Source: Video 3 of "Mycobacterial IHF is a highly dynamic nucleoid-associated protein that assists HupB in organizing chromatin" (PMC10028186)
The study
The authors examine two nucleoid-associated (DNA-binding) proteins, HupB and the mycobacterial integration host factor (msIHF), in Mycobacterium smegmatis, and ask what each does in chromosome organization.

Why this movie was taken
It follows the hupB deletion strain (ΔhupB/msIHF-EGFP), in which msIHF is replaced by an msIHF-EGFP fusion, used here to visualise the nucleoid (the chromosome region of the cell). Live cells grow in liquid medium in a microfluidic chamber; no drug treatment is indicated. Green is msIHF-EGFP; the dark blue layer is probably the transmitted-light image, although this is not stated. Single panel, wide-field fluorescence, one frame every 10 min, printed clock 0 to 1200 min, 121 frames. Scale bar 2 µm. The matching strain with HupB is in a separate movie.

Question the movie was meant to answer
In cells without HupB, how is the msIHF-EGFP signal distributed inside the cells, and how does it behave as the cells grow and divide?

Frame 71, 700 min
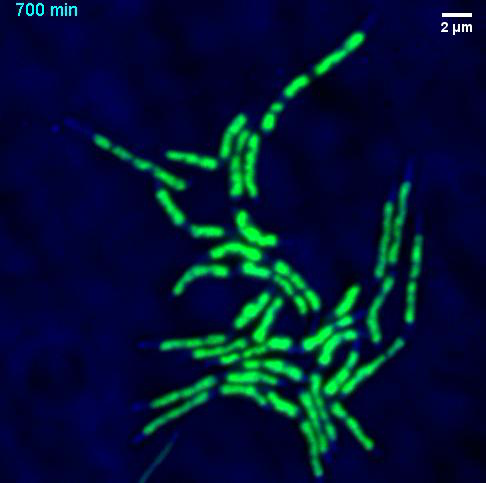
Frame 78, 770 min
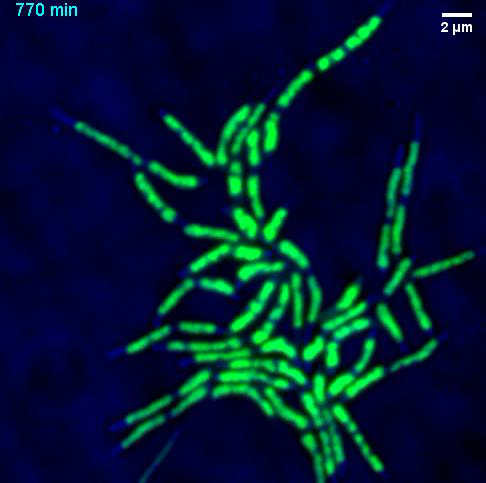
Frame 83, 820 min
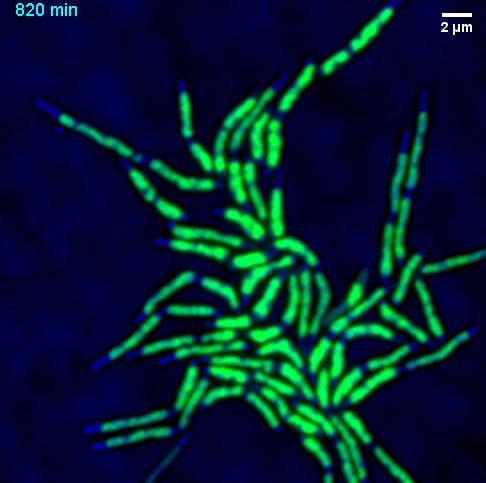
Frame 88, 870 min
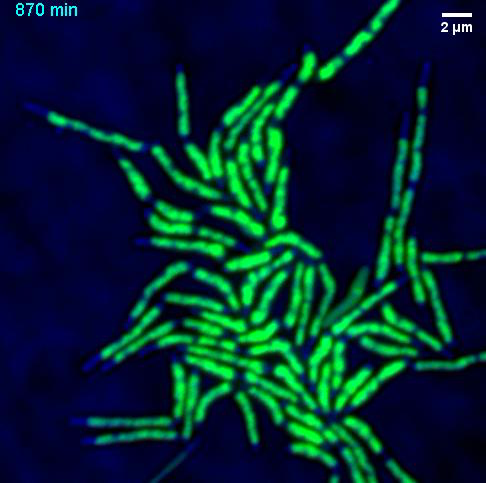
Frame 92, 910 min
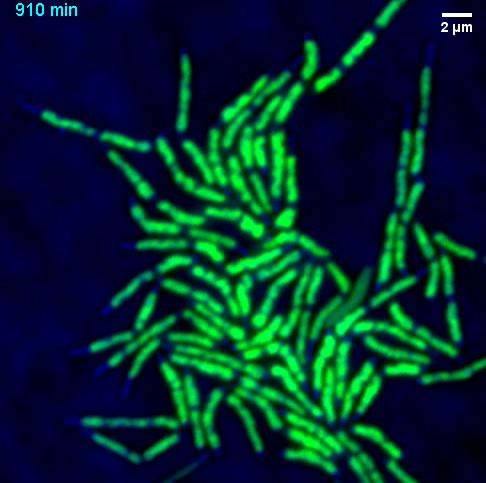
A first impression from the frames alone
A cell elongates around one contracting msIHF-EGFP body, then the protein spreads through a cell that keeps most of its signal. Frames: from about 670 to 820 min the cell grows from about 3.3 to 4.9 µm. Its bright stretch never splits, shrinks from about 2.1 to 1.5 µm, then becomes a focus and is gone by 870 to 890 min. Diffuse signal rises in the ends beforehand, and the notes put the loss of summed signal at only about a tenth. Adjacent cells stay bright, so bleaching is unlikely. Knowledge: msIHF binds DNA and is essential, so diffuse signal implies it is no longer held on an organised nucleoid. Inference: growth was uncoupled from chromosome replication or segregation, followed by nucleoid compaction and DNA degradation or msIHF release inside a closed envelope. The failure starts more than 100 min before the cell looks abnormally dim. One cell cannot show that missing HupB is the cause.

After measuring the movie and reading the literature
One untreated bacterium's glowing DNA-protein body disappears
In one cell of one untreated colony, the single glowing body of a DNA-binding protein shrank to a spot and vanished while the cell was still lengthening, and the protein stayed spread through the unburst cell to the end of the movie; whether its DNA was lost was not tested.

What cannot be tested comes first. The movie has no DNA dye, break reporter or viability marker, so DNA loss, its cause and cell death are inferences. The event was seen in one cell of one movie and had no clean repeat in the two others.

In the ΔhupB/msIHF-EGFP colony, a short cell born near 600 min carries one bright msIHF-EGFP body. It reaches about 2.4 µm at 680-730 min, is 2.0 µm at 750-780, then falls to 1.6 at 820, 0.8 at 850, 0.4 at 870 and is absent at 880 min. Its width stays near 0.7 µm until 850 min, so it shortens and does not simply fade. A second measurement along the axis fluctuates before 780 min, so only the last 90 min are firm contraction. The cell lengthens from about 4.8 to 5.5 µm during that time, more slowly than before; ends were placed by hand and later lengths disagree between placements. Diffuse signal rises as the body shrinks, and the cell stays dim and nearly even to 1200 min.

Artefacts do not explain it. Other bodies keep their brightness, and the cell has one continuous outline. Displayed total falls 5-9% from its peak, but the body was clipped until about 850 min, so more may have been lost. Accumulation of signal also stopped near 770 min, which favours a cell already failing.

The best reading is degradation or fragmentation of the chromosome inside an unlysed cell (about 55%). Release of msIHF from DNA still present is the main rival: msIHF binds briefly, novobiocin disperses it, and HupB-positive drug-treated cells can also become diffuse. Failed replication or segregation as the first fault is not shown. A neighbour separated by 730 min, but against the strain's mean of 177 ± 30 min this cell was not clearly late before its body began to shrink.

The parts of the source paper read, with Figs 4 and 5, Text S1, Table S2 and Image_6, do not mention it. They do report blue-light sensitivity of this strain, a possible trigger. The same laboratory described a close sequence under griselimycin: HupB-EGFP condenses to one spot, vanishes and leaves dispersed signal with growth arrest. What remains new is one drug-free case, slower, with most msIHF signal kept. It says nothing about whether missing HupB is the cause.

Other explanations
1) msIHF released from DNA that is still present (topology change or compaction), about 25%. For: msIHF is mostly mobile and novobiocin disperses its pattern; Video_2 has diffuse cells. Against: here the body shrinks to a focus, and it never reforms. 2) General failure or energy collapse with protein detachment, about 15%. For: signal accumulation stops near 770 min, growth slows during the loss. Against: the cell still lengthens about 0.7 µm during the loss; EGFP is kept. 3) Overlapping cells, about 3%. Against: body disappears in place within one outline while the diffuse signal rises. 4) Focus, bleaching or display change, about 2%. Against: neighbours constant. First reader's version, failed replication or segregation as the primary event: untested. The strain's mean separation time is 177 ± 30 min; counted from birth near 600 min, a single body is not clearly late until about 780 min, when it is already shrinking. msIHF depletion as in Fig. 5 is unlikely because the signal is not depleted.

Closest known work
Nearest opened: PMC6761567, same laboratory and method. In griselimycin-treated M. smegmatis, 50% of the cells with dispersed fluorescence (n = 20) stopped elongating, and their dispersion followed sudden condensation of HupB-EGFP to a single bright spot that rapidly disappeared; possible chromosome fragmentation. Same: compact spot, disappearance, diffuse protein, lasting arrest. Left as new: no drug added, msIHF reporter in a strain without HupB, loss spread over about 90 min while the cell still lengthens, and most displayed signal kept; all from one cell. PMC5638614 and PMC5862497 (abstracts only): E. coli recBC mutants lose terminus DNA in one daughter after division-linked breakage. PMC5676037 (listed only): HupB in M. smegmatis.

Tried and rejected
Contraction starting at 700-750 min: withdrawn as firm, because the axis profile does not show a steady fall until about 780 min. Lower-flank diffuse signal as an early marker: partly neighbour blur. Growth stopping exactly when the focus vanishes: withdrawn, ends were hand-placed and two placements disagree. Total signal as proof of conservation: weakened by clipping. Loose patch detector flagged many cell gaps; replaced by a flatness-limited one that finds the known cell. Video_1 dim tails as a repeat: not accepted. Searches for mycobacterial chromosome degradation or growth without DNA gave only the papers named.

